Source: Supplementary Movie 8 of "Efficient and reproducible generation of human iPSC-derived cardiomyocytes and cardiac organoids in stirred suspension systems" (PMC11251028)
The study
The authors differentiate human iPSCs into cardiomyocytes in a stirred bioreactor or in standard monolayers, freeze and thaw the cells, and compare their structure and function, including in engineered heart tissues (EHTs): cells cast in a fibrin-based gel and held between flexible posts, whose deflection is used to calculate force.

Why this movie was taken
It accompanies the optogenetic pacing tests of EHTs. It shows one EHT made from cryopreserved bioreactor-differentiated cardiomyocytes (control line WTC-Cas9), transduced with an adenovirus carrying ChR2-YFP, a light-gated channel fused to a yellow fluorescent protein. Green is presumably the YFP signal, marking transduced cells; it is not a calcium or voltage sensor. The legend says "after 7 days in culture", which could be the time of transduction or of filming. Single panel, 51 frames, about 20 distinct. Frame interval and any pacing rate are not stated; the bar is 50 pixels, with no micrometre scale.

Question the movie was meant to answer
Where is the ChR2-YFP signal in the tissue, and does the tissue move during the recording, and if so how?

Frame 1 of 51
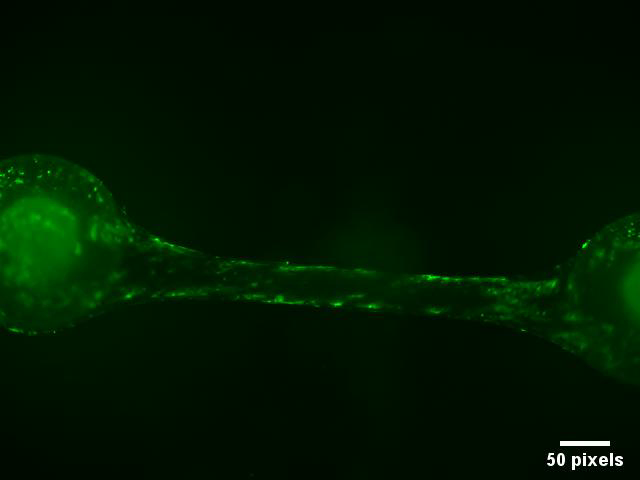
This engineered heart tissue is a strip of iPSC-derived cardiomyocytes in a fibrin-based gel, wrapped at each end around a flexible post. Over days in culture, such cells generally compact the gel, align along the line of tension and couple electrically through gap junctions. In cells that make ChR2-YFP, blue light opens the cation channel and depolarises the membrane; calcium then enters, sarcomeres shorten, and the strip should pull its posts together. Because current can spread through gap junctions, not every cell needs the channel. The light that excites YFP may also open ChR2, so imaging itself could pace the tissue.

Here the gel has compacted into a narrow waist between two broad ends. ChR2-YFP is patchy: bright, elongated cells or cell groups lie lengthwise along both margins of the strip, with speckles around the ends, while the middle is dimmer. Adenovirus probably reached surface cells best, although cells may also be denser there, or simply overlap more in projection at the edges. The diffuse, round glow inside each end is probably the post, but blurred brighter patches lie within it where it is fully visible, so expressing cells out of focus may add to it. Lengthwise orientation fits alignment under tension, but one frame cannot show whether the tissue is relaxed or contracting.

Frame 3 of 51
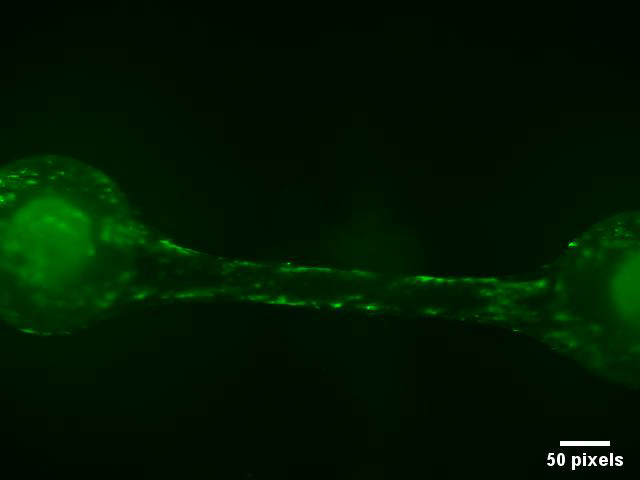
The tissue has begun a twitch: its cardiomyocytes are shortening together and pulling the two flexible posts toward each other. It was essentially still at first. Then both ends moved inward by similar amounts, narrowing the gap between them by about a twentieth, while the ChR2-YFP cells at mid-waist hardly shifted. Opposed movement about a still centre means active shortening, since stage drift would carry everything the same way. Speckles in one end are smeared lengthwise, probably because they moved during the exposure, so this is likely still the fast upstroke.

Underneath, an action potential has probably spread through coupled cells, with calcium release letting myosin pull on actin. The frames cannot say whether ChR2 or a spontaneous pacemaker cell triggered it, and the brightness of YFP does not report activation. The diffuse glow travels with each end, so it belongs to the post or the tissue around it rather than to fixed background light.

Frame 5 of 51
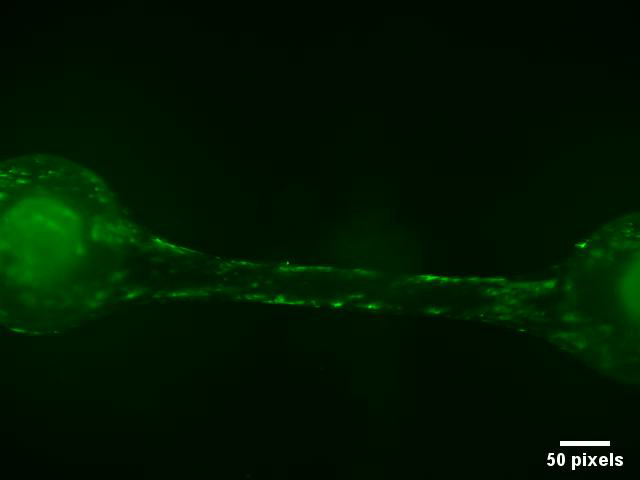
The tissue has passed the peak of its first twitch and is now relaxing: its cardiomyocytes are losing tension, and the bent posts are springing back and stretching the strip. Both ends first crept slightly further inward, then moved outward by similar amounts, widening the gap between the posts by almost four percent and undoing most of the shortening, while ChR2-YFP cells at mid-waist barely moved. This mirrors the contraction and confirms a reversible twitch rather than drift or lasting compaction. Some bright spots in the ends are still smeared lengthwise, so this exposure caught the last part of the recoil.

In cardiomyocytes generally, relaxation follows when SERCA returns calcium to the sarcoplasmic reticulum and the sodium-calcium exchanger removes some from the cell, so cross-bridges detach; none of this is visible here. Because so little shortening was left after the first inward movement, that movement was the end of the upstroke, and the peak fell at or close to the next frame. The trigger remains unknown.

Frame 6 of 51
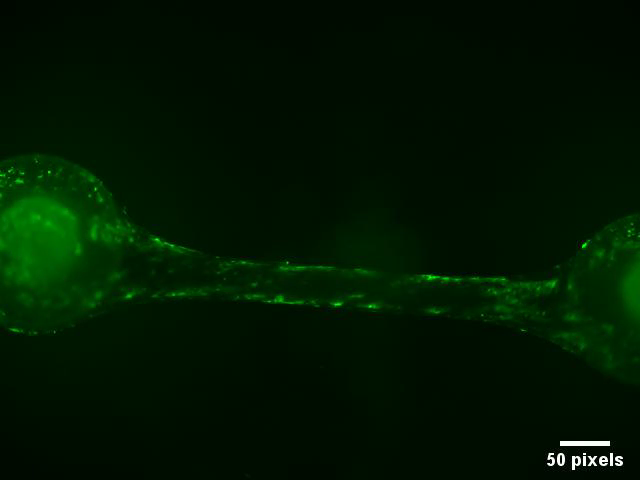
The tissue is finishing its relaxation: both ends moved slightly further outward while the ChR2-YFP cells at mid-waist stayed almost still. The gap between the posts widened by only about half a percent, far less than the main recoil. The speckles in the ends, previously drawn out lengthwise, are now compact points, so the tissue has slowed nearly to rest. This supports reading the earlier smear as motion during exposure, although video compression may add to it.

The cells beside the post moved more than those farther along the neck, as expected if the whole strip lengthens about its centre. Slowing fits the last cross-bridges detaching as calcium falls, with the posts' pull nearing balance with the tissue's passive tension; gel viscosity could also contribute. With no stated frame interval, the relaxation time cannot be measured, and another frame is needed to show whether the tissue has stopped.

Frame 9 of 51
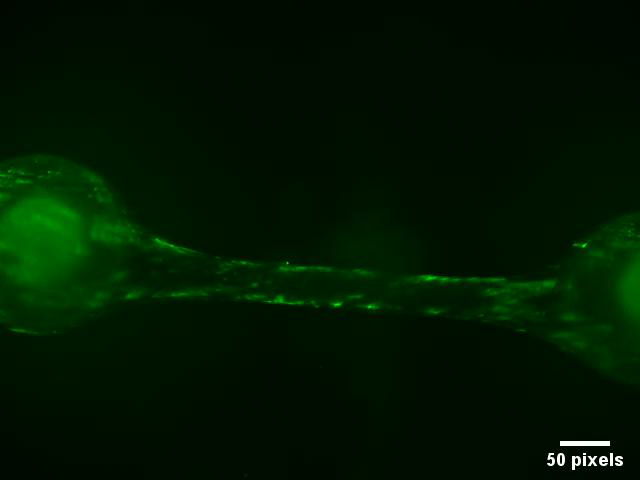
The tissue has started a second twitch: after a pause at its relaxed length, its cardiomyocytes are again shortening together and drawing both posts inward. ChR2-YFP speckles in both ends have stretched into lengthwise streaks reaching from their resting positions toward the waist, while cells at mid-waist stay sharp and nearly still. Opposed motion about a still centre rules out a focus change or a shaken stage, and shows that the streaks come from movement during the exposure. Their lower peak brightness is therefore smear, not loss of YFP.

Because the streaks begin at the resting positions and are still brightest near them, this exposure probably caught the onset of shortening, as a new action potential releases calcium and cross-bridges form. Before that the tissue recoiled by no more than a trace and lay still, so it had reached rest between beats. A second beat shows the tissue recovers and can be re-excited, but two beats cannot establish a regular rhythm or distinguish light pacing from spontaneous beating.

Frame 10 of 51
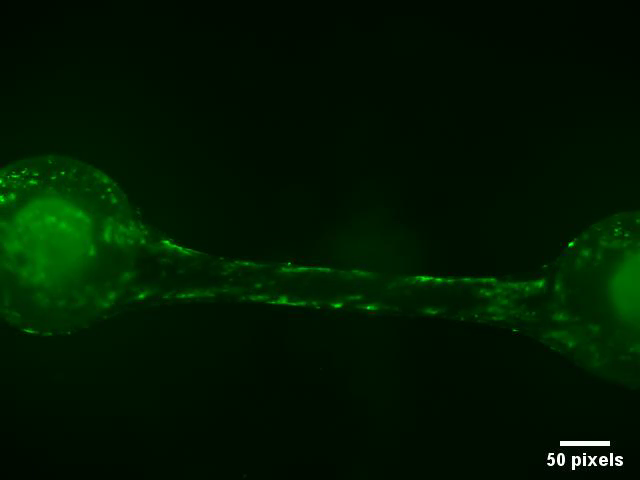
The tissue has shortened further and is probably near the peak of its second twitch, where the cardiomyocytes' pull is about matched by the bent posts and moving tissue briefly slows. Both ends have moved inward again, leaving the gap between the posts about four to five percent narrower than at rest, and the ChR2-YFP speckles are compact points once more. Their sharpness at this shortened position means little motion during the exposure, which supports reading the preceding streaks as the fast upstroke. The brighter spots reflect lost smear, not more channel.

Marked cells shift most beside the posts, less along the neck and hardly at all at mid-waist. Shortening is therefore spread along the strip, including stretches with little YFP, as expected if unmarked cells are recruited through gap junctions, although some could be shortened passively by their neighbours. Whether this is the true peak depends on the next distinct image, and the trigger is still unknown.

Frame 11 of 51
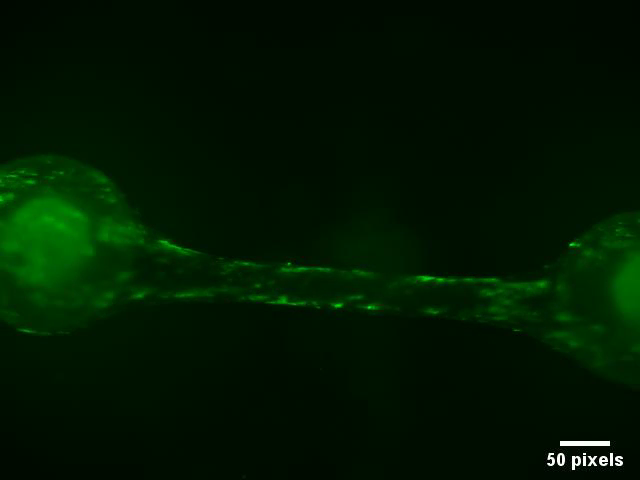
The tissue has passed its second peak and begun to relax: cardiomyocyte tension is falling below the pull of the bent posts, which are springing back and re-lengthening the strip. ChR2-YFP speckles around the fully visible post have become lengthwise streaks whose inner ends lie at their previous, shortened positions and whose tails point outward. Marked cells near the opposite post also shift outward, while those at mid-waist stay sharp and almost fixed. The exposure therefore probably caught the start of recoil, which supports the earlier reading that the preceding image was near the peak. The dimmer speckles again reflect smear rather than YFP loss.

Recoil follows without a visible hold at the shortened length, as expected if calcium is already being cleared and cross-bridges are detaching, though a brief plateau could fall between images. If the imaging light opens ChR2, it is not keeping the tissue contracted; the trigger stays unresolved.

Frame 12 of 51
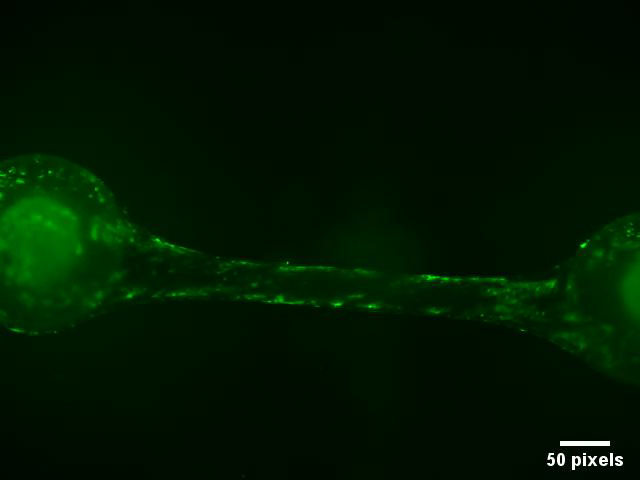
The tissue has gone through the main recoil of its second twitch: as its cardiomyocytes lose tension, the bent posts straighten and stretch the strip back out. Both ends moved outward by similar amounts, widening the gap between the posts by about three percent and returning it almost to its resting width. ChR2-YFP cells shifted most beside the posts, less along the neck and hardly at all at mid-waist, so lengthening is again distributed along the strip.

Speckles in the ends have tightened from lengthwise streaks into points, meaning the tissue has probably slowed close to its relaxed length. This confirms that the preceding streaks marked recoil and that their dimness was smear. The same marked cells reappear in the same arrangement, so the strip deforms elastically, without visible slippage or tearing. Falling calcium and detaching cross-bridges probably underlie the loss of tension. A small, slow final recoil, as after the first beat, may remain; the trigger is still unresolved.

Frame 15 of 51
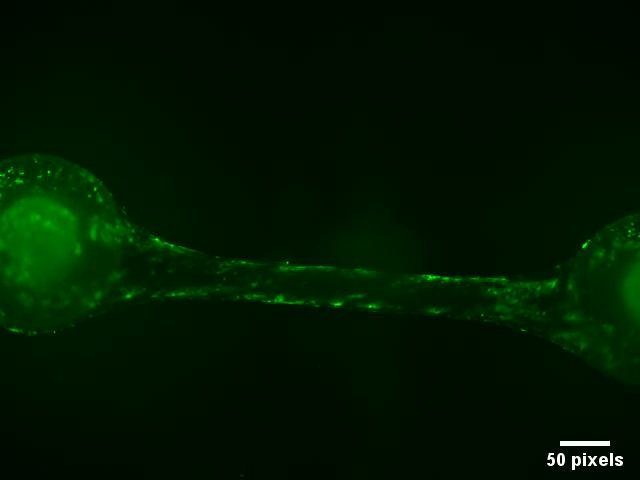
The tissue is completing the slow tail of its second relaxation and is settling near resting length, with the cardiomyocytes' remaining tension about balanced by the pull of the nearly straightened posts. Both ends crept outward very slightly, widening the gap by well under one percent, most of it early in the interval. ChR2-YFP cells along the neck and mid-waist barely moved, and the speckles stayed compact, so little motion remains. The first beat also ended in a small, slow recoil, which suggests that this is a property of the tissue: probably the last cross-bridges detaching as calcium falls, plus viscous creep of the gel.

No third twitch has begun. The earlier upstrokes appeared about six frames apart, so a regular rhythm would bring another around now or within the next few frames. Regular timing would still not separate light pacing from a steady spontaneous pacemaker.

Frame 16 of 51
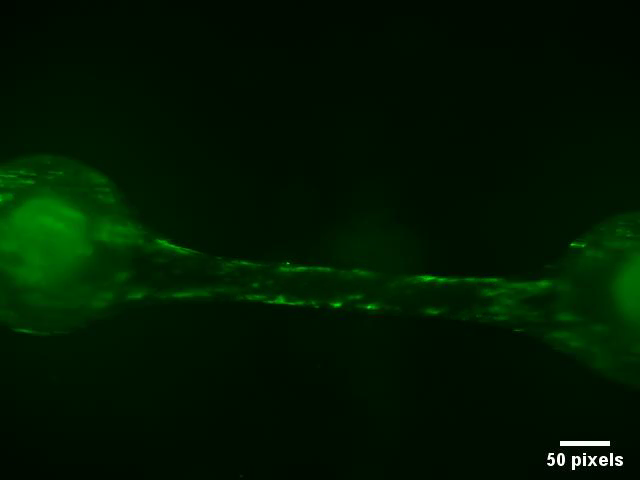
The tissue has started a third twitch: its cardiomyocytes are shortening together again and drawing both posts inward after resting near full length. ChR2-YFP speckles in both ends have become lengthwise streaks that start at their resting positions and reach toward the waist, while marked cells at mid-waist stay sharp and in place. As in the second beat, this exposure caught the upstroke, when a new action potential has probably released calcium and cross-bridges are forming. The streaks span a shortening of roughly four percent of the gap between the posts, so much of the contraction probably fell within one exposure, far faster than the slow tail of relaxation.

The beat arrived about when a regular rhythm predicted: the detected upstrokes are now six and seven frames apart, a difference expected if the beat interval is not a whole number of frames. This supports steady beating, but it fits light pacing and a spontaneous pacemaker equally well.

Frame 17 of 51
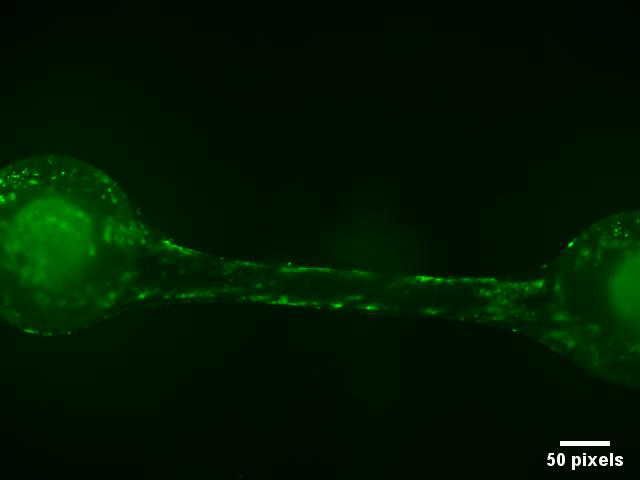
The tissue has completed its third contraction and is probably near peak shortening, where cardiomyocyte pull is about matched by the bent posts. Both ends now lie inward by similar amounts, and the gap between the posts is about five percent narrower than at rest. The ChR2-YFP speckles have sharpened into points at the inward ends of their earlier streaks, confirming that those streaks recorded inward motion covering most of the shortening, and that the tissue then slowed. Their renewed brightness is again lost smear.

Marked cells around the post move inward together with it, while displacement fades along the neck to almost nothing at mid-waist. The narrow strip is therefore doing most of the visible shortening, and the tissue wrapped around the post is largely carried along. The sequence of streaks, then sharp points, closely repeats the second beat, so excitation and calcium release are probably similar from beat to beat. That repeatability does not identify the trigger, and the next distinct image must show whether this was the peak.

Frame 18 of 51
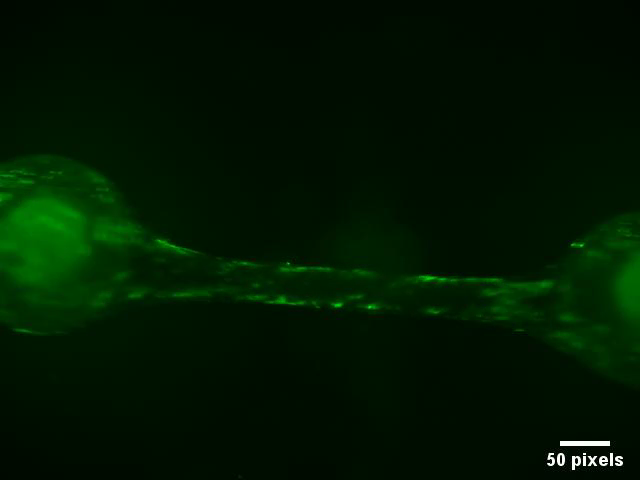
The tissue has passed its third peak and begun to relax: as its cardiomyocytes lose tension, the bent posts spring back and re-lengthen the strip. ChR2-YFP speckles around both posts have become lengthwise streaks that run outward from about their previous, shortened positions, while marked cells at mid-waist stay sharp and nearly fixed. This supports the preceding image being close to the peak, and the speckles' dimming is again smear.

Upstroke, near-peak and recoil fell in three successive frames, in the same order as in the second beat. At this coarse sampling, contraction duration is therefore similar from beat to beat, probably because calcium release and removal are also similar. Both ends recoil within the same exposure, but this does not prove that all the cells relax together: the strip pulls on both posts at once, so tension lost in one region would release both. The trigger remains unknown.

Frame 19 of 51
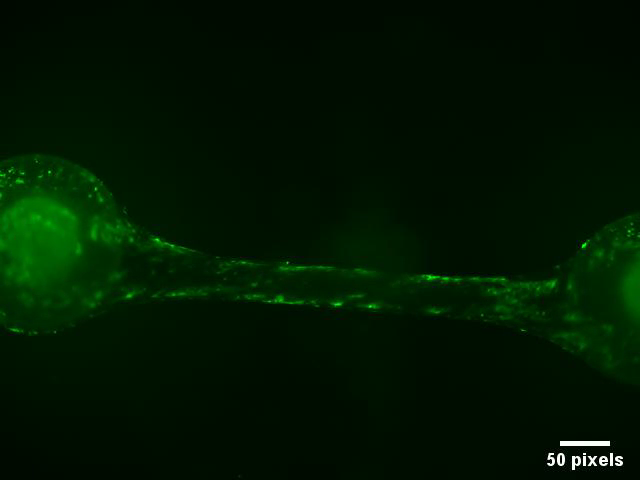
The tissue has completed the main recoil of its third twitch: with cardiomyocyte tension mostly gone, the bent posts have straightened and pulled the strip back out. Both ends moved outward, widening the gap between the posts by roughly two percent from the midpoint of the streaks and bringing it to within a fraction of a percent of its resting width. The ChR2-YFP speckles in both ends have tightened from streaks into points near the streaks' outward ends, so the tissue has slowed again. Marked cells on the neck shifted less than those around the posts, and those at mid-waist hardly moved.

Most of the re-lengthening took about two frames, as in the second beat, leaving only the slow tail expected from the earlier relaxations. Calcium removal by SERCA and the sodium-calcium exchanger is probably fast enough to let cross-bridges detach well before the next beat, so tension need not build up from beat to beat. The posts' elastic pull sets part of this speed, however, so recoil is not a direct readout of calcium decline. The trigger remains unknown.

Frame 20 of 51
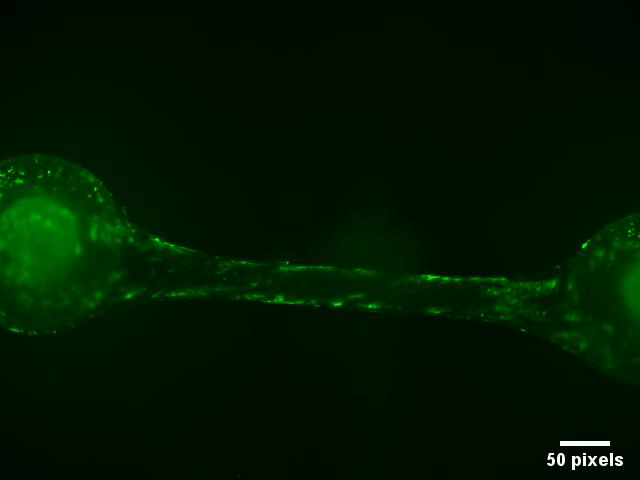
The tissue has almost stopped moving after its third twitch. It lies near its relaxed length, where the cardiomyocytes' remaining tension roughly balances the pull of the nearly straightened posts. ChR2-YFP speckles around the fully visible post crept outward by at most a trace, barely above what can be resolved, while marked cells on the neck, at mid-waist and near the opposite post held their places. All stayed sharp.

The abrupt drop from the main recoil to near-stillness matches the end of the first two beats, so most cross-bridges had probably already detached, leaving only a slow residue or gel creep. The marked cells returned to their previous resting arrangement, with no sign that the strip is staying shorter from beat to beat. The tissue therefore has a real rest between beats. If the rhythm holds, the next upstroke should appear around frames 22 to 23.

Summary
This engineered heart tissue works as a small muscle strip. Its iPSC-derived cardiomyocytes shorten along the strip's length and bend two flexible posts inward; when the cells lose tension, the posts spring back and stretch the strip out again. The underlying steps, an action potential spreading through coupled cells, calcium release and cross-bridge cycling, are inferred from other work and not seen here.

The notes follow three twitches. The first shortening was caught at frame 3, peaked around frames 3–4, recoiled by frame 5 and was near rest at frame 6. The second began at frame 9, was near its peak at frame 10, recoiled at frames 11–12 and settled by frame 15. The third began at frame 16, was near its peak at frame 17, recoiled at frames 18–19 and was almost still at frame 20. Beating then continued to the end, with further peaks near frames 24, 30–31, 37, 44 and 51: eight twitches in all, the last still shortened when the recording ends. Their timing fits one steady interval of about 6.7 frames, and resting length did not drift. At peak the gap between the posts was about 5% narrower than at rest. Without a frame interval, the rate in time and the speed remain unknown.

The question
The movie answers both parts clearly for a single focal view, but does not identify what paces the tissue. ChR2-YFP is patchy: it marks elongated cells or groups along both margins of the strip and speckles in the tissue around the posts, while the middle is dimmer (frame 1). The diffuse glow inside each end is probably the post, perhaps with out-of-focus expressing cells. The tissue moves in regular, reversible twitches: both ends travel inward by similar amounts while mid-waist stays nearly fixed (frame 17 against 1), then return to nearly the same positions (frames 6, 12 and 20). No brightening that would mark a light pulse appears, and this tissue is not shown without the imaging light, so light control is not shown. Regularity does not settle it: human EHTs can beat spontaneously and regularly after about a week in culture (PMC10730631), at 40–70 beats per minute in another study (PMC3197640).

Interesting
First, shortening is spread along the whole waist despite patchy ChR2-YFP: marked cells move progressively less toward a still point near the centre, and local shortening is roughly 4–7% along the strip, while tissue around the posts is carried along almost undeformed (frame 17). Unmarked cells may be recruited through gap junctions, although neighbours could shorten them passively. I am fairly confident of the pattern, but not of the cause. Local strain mapping with calcium imaging at a wavelength that spares ChR2, with and without a gap-junction blocker, would test it.

Second, the main recoil ends in a small, slow tail: a few percent of the twitch is left after the fast phase and fades over about one to two frames, in the same way in every beat that is followed to rest. This could be late calcium removal or gel viscosity; confidence is moderate, because part of it is blur within single exposures. Faster imaging with SERCA inhibition, and passive stretch after blocking myosin, could separate them.

Third, ChR2-YFP favours the margins, which could mean limited viral penetration, denser cells or projection. Confidence in any cause is low. Sections stained for YFP and troponin would decide.

